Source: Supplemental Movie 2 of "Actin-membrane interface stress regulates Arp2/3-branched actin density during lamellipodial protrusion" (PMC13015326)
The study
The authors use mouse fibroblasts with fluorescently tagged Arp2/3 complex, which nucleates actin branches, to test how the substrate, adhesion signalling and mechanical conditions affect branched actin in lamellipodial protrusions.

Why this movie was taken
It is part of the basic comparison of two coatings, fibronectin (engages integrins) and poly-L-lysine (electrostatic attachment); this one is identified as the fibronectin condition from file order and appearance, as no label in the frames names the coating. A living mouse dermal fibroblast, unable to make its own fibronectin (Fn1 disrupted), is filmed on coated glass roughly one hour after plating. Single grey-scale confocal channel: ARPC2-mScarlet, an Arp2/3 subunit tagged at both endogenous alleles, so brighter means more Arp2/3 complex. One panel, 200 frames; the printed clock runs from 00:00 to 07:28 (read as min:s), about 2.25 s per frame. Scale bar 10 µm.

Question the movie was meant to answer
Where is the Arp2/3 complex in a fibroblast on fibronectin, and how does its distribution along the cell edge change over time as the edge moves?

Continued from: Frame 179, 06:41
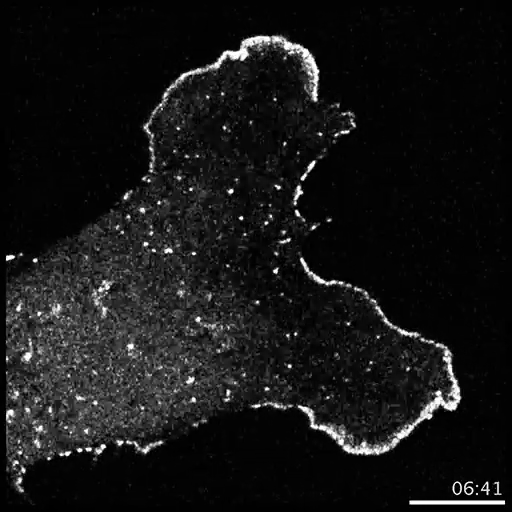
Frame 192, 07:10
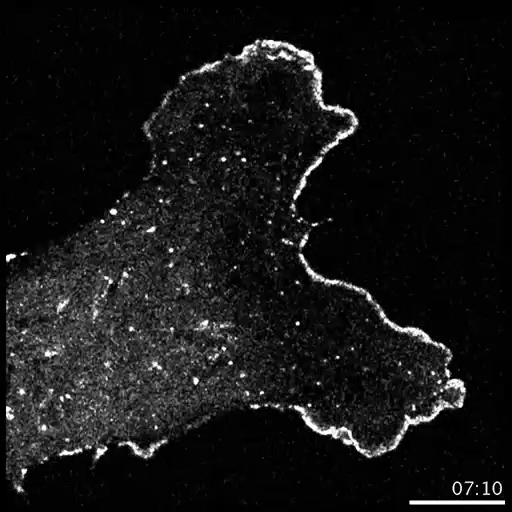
The fibroblast restarts branching at the small lobe before it collapses. ARPC2 first strengthens along the concave edge below. By 07:01 it forms a nearly continuous rim around the lobe, which thickens by 07:10 as the ragged upper side fills in while the tip barely advances. ARPC2 also bridges most of the gap toward the bay, so a quiet edge can still be reactivated, probably by renewed local WAVE/Rac activity.

The arm's front does the opposite. Its upper face hollows about half a micrometre by 06:58, while the old point pushes out about 0.7 µm as a rounded, ARPC2-lined knob on a narrow neck, probably folded membrane with little anchorage. Underside branching fills in beside the neck, while the main bulge's proximal side withdraws about 0.8 µm and crumples into a bright loop, probably through lost grip and folding. The distal part of the bay-facing flank instead deepens its band and gains about half a micrometre.

From about 06:55, the upper lobe's apex band splits into doubled strands as its top slips back about 0.7 µm, suggesting a ruffle. Its outer flank's rim fades as that edge slips back about half a micrometre.

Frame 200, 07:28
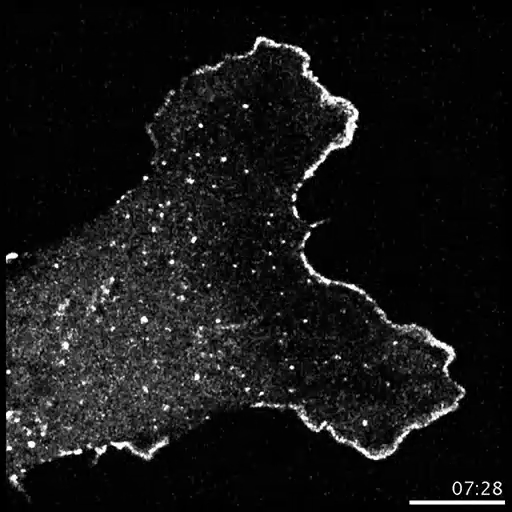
The fibroblast turns the small lobe's restarted branching into protrusion. From about 07:17 its ARPC2 band deepens, and the pointed lobe becomes a blunt front: upper and lower shoulders each gain roughly 1 µm, while the foremost tip barely moves. The neighbouring cleft-facing side of the upper lobe withdraws about 1 µm with its rim intact. The doubled strands at that apex fragment and clear by about 07:19, leaving a thin rim and no closed vesicle, which supports a ruffle collapsing.

The arm's knob flattens into the front as the underside advances beside it, though the old point and the hollow above it persist. Its upper shoulder gains about half a micrometre under a thickening band, and the proximal underside loop resolves into a smooth rim. ARPC2 nearly closes the gap into the bay without clear advance.

Overall, Arp2/3 lines most distal edges, but deep, graded bands accompany advance better than its mere presence; anchorage or load probably decides the rest.

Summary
This fibroblast keeps Arp2/3 at the edges of its lamellipodia, where new branches probably form under WAVE/Rac control and push the membrane. It redistributes this activity within seconds. At 00:00, ARPC2 lines the main lobes and the bay between them, while much of the flank near the body is bare. The middle lobe advances into the bay by 00:33, then loses its rim piece by piece, first on its cleft-facing side (by about 01:50) and last at its bay-facing corner (by 03:18), and withdraws in the same order between about 01:50 and 04:20. The upper lobe's apex repeats this: it loses its rim by about 02:20 and shrinks to a narrow spike by 03:36. Unlike the middle lobe it recovers: ARPC2 re-lines the spike, joins the neighbouring front at 04:44, and the apex is rebuilt by 05:29. The lower arm's underside repeatedly splits and rebuilds its active stretch, gaining up to about 5 µm by 07:28. Its tip cycles through loading, folding and collapse, with clear ruffle-like folds around 04:20-04:40 and 05:45-06:00, and ends only about 1 µm further out. The small lobe fades from about 05:56 and restarts branching by 07:10. By 07:28, a thin ARPC2 rim lines the bay where the middle lobe had been. Anchorage and load probably decide whether branching becomes protrusion.

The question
The movie largely answers this for one cell. ARPC2 concentrates in a rim about 1 µm deep along distal edges, including concave ones, with a dimmer interior pool and puncta (00:00, 07:28). The rim changes within seconds by loading, fading, sliding, splitting and merging. Along the whole outline, the fifth of the edge with least ARPC2 retreats at about 0.5 µm/min on average and the fifth with most advances at about 0.9 µm/min. The link is moderate (correlation about 0.4), strongest when ARPC2 trails edge movement by about 5 s, and halved for movement about 10 s ahead, so the band reports current or just-completed advance better than it predicts the next. Part of that trailing is expected because advance leaves network behind it, and the brightest rim is clipped. Retreating edges can keep ARPC2 (02:58, 03:18, 05:02): roughly a quarter to a third of clearly retreating edge still has a bright rim, against 70-80% of advancing edge. The movie's caption gives the coating as fibronectin. In the companion movie on poly-L-lysine, ARPC2 instead forms a broad, mottled zone with radial streaks and no continuous narrow rim. The narrow rim thus goes with fibronectin in these two examples, but single cells at different display settings cannot show why.

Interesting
1. The arm's tip repeatedly loads ARPC2, folds and clears with little lasting gain, while the adjacent underside advances. At 04:19 the rim peels inward at 9-13 µm/min, faster than lamellipodial flow reported elsewhere (0.5-7 µm/min, PMC2535565), which favours folding. Weak anchorage at the tip could explain this. I am confident about the cycles, less so about the cause. Imaging paxillin, a membrane marker and actin flow together, with z-stacks, would separate slipping from ruffling.

2. Rim loss precedes local retreat in two lobes. Across the middle lobe, most stretches are 1 µm back some 5-70 s after their own rim fades; the apex follows the same order over a longer time. Residual adhesions or linear actin could hold the edge meanwhile. The order is clear, the mechanism a guess, and only the apex recovers. Acute Rac or Arp2/3 inhibition, with an adhesion marker and with or without myosin inhibition, would test whether a similar delay follows.

3. Active stretches slide, split and merge along the edge (02:58, 03:18, 04:44), suggesting an excitable WAVE/Rac system whose activation spreads sideways. In other cells Rac activity is maximal during local protrusion with almost no delay (PMC10724141). Confidence is moderate, because competition for Arp2/3 or membrane tension could contribute. Edge kymographs of ARPC2 with a WAVE marker or Rac sensor, plus local optogenetic Rac activation, would test spread against distant suppression.

